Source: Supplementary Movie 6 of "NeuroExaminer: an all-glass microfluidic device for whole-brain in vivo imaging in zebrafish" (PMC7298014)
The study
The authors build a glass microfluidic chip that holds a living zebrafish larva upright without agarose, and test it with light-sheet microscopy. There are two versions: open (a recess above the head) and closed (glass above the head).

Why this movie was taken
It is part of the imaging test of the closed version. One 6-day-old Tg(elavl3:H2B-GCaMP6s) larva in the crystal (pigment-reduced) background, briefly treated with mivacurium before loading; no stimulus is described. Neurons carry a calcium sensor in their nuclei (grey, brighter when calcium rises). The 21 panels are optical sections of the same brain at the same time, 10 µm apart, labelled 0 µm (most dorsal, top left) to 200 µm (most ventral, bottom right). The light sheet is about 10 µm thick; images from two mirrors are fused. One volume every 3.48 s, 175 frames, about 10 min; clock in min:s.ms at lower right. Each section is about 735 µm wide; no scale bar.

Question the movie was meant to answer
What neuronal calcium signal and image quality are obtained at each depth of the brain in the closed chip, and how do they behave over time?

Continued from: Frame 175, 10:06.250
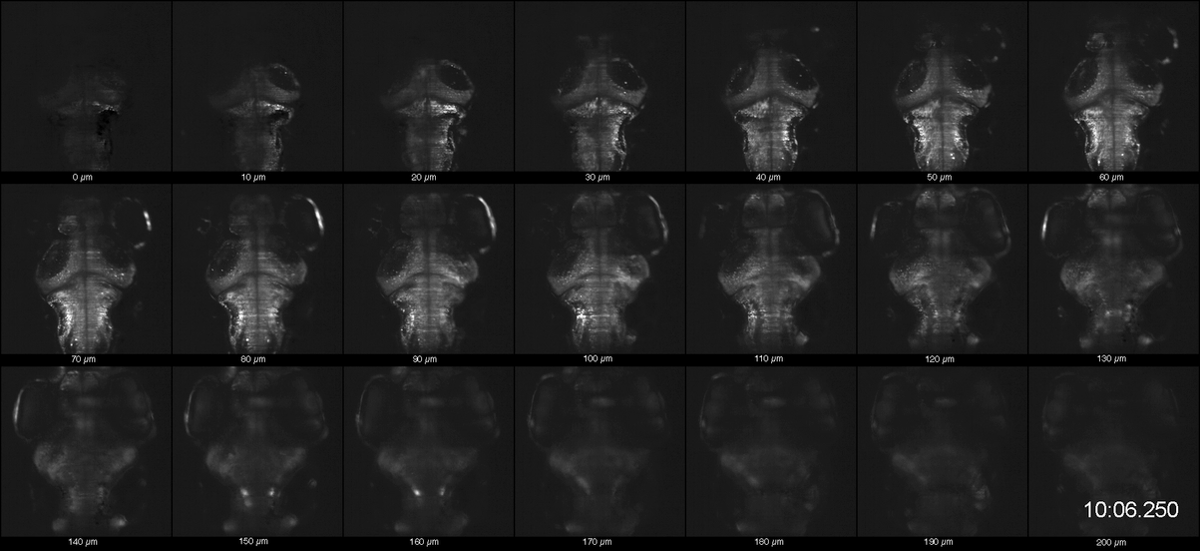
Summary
Neurons in this larva's brain first worked in shared bouts, then fell quiet, and finally gained calcium slowly and broadly in the hindbrain. H2B-GCaMP6s reports firing with a delay, so bursts are smoothed. Nine strong bouts began between 0:03 and about 3:40, every 20–35 s, with the hindbrain, midbrain and the band between the eyes rising together. Weaker ones followed near 4:07, 4:35 and 4:49, and a faint one near 7:05. Two slow processes ran beside them. Paired deep hindbrain spots climbed from about 1:13 and 2:09 to roughly 2.5 times their early brightness and levelled off. Lateral hindbrain rows rose on both sides from about 5:30; the rise spread to the midline and, after about 9:00, to the cerebellum and midbrain. Forebrain and retinas sank instead. Coupled, probably premotor, circuits fit the bouts; what ended them is unknown.

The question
The movie answers partly. To about 100–120 µm, calcium signals are readable in single nuclei or small groups (0:13, 7:15). Nuclei on the two sides enter at different depths, so 0–20 µm samples the brain unevenly. At about 130–170 µm, signals are mostly regional but still change, as in the band between the eyes and the paired spots. At 190–200 µm only a faint flicker accompanies the bouts, possibly scattered light from above, so local activity is unreadable. The larva stays steady between volumes but creeps about 12 µm headward and about 5 µm in depth over ten minutes, so long comparisons of single cells need registration. In the open-chip companion recording (Supplementary Movie 4), nuclei remain distinguishable at 150–160 µm. Bouts there also stop, at about 1:30, but return from about 7:50, and no slow hindbrain rise appears. With one recording of each chip shown, these differences cannot be assigned to the glass.

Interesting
1. Strong synchronous bouts stop after about 3:50. The open-chip brain also goes silent for minutes, so a pause need not come from the closed chip. Settling after loading, adaptation to the scanning light or a change of internal state could explain it. I am confident of the change, not of its cause. Longer recordings, delayed light onset and fictive motor recordings would test it.

2. The paired deep hindbrain spots rise smoothly and ignore the bouts. Constant strong expression cannot explain this, and the small drift is unlikely to, because they stay brightest at 150–160 µm throughout. Tonic firing or slow calcium loading is plausible; confidence is moderate. Registration to a brain atlas, a calcium-insensitive nuclear marker and silencing of the cells would test it.

3. The late hindbrain rise starts in lateral rows, spreads and accelerates, while the forebrain stays dim. I am confident of the rise, since it appears on both sides and in many sections. Its meaning is uncertain: growing tonic activity, or calcium overload from low oxygen or light exposure. Monitoring heartbeat and oxygen, varying chip flow and light dose, checking recovery and adding a reference marker would separate these.

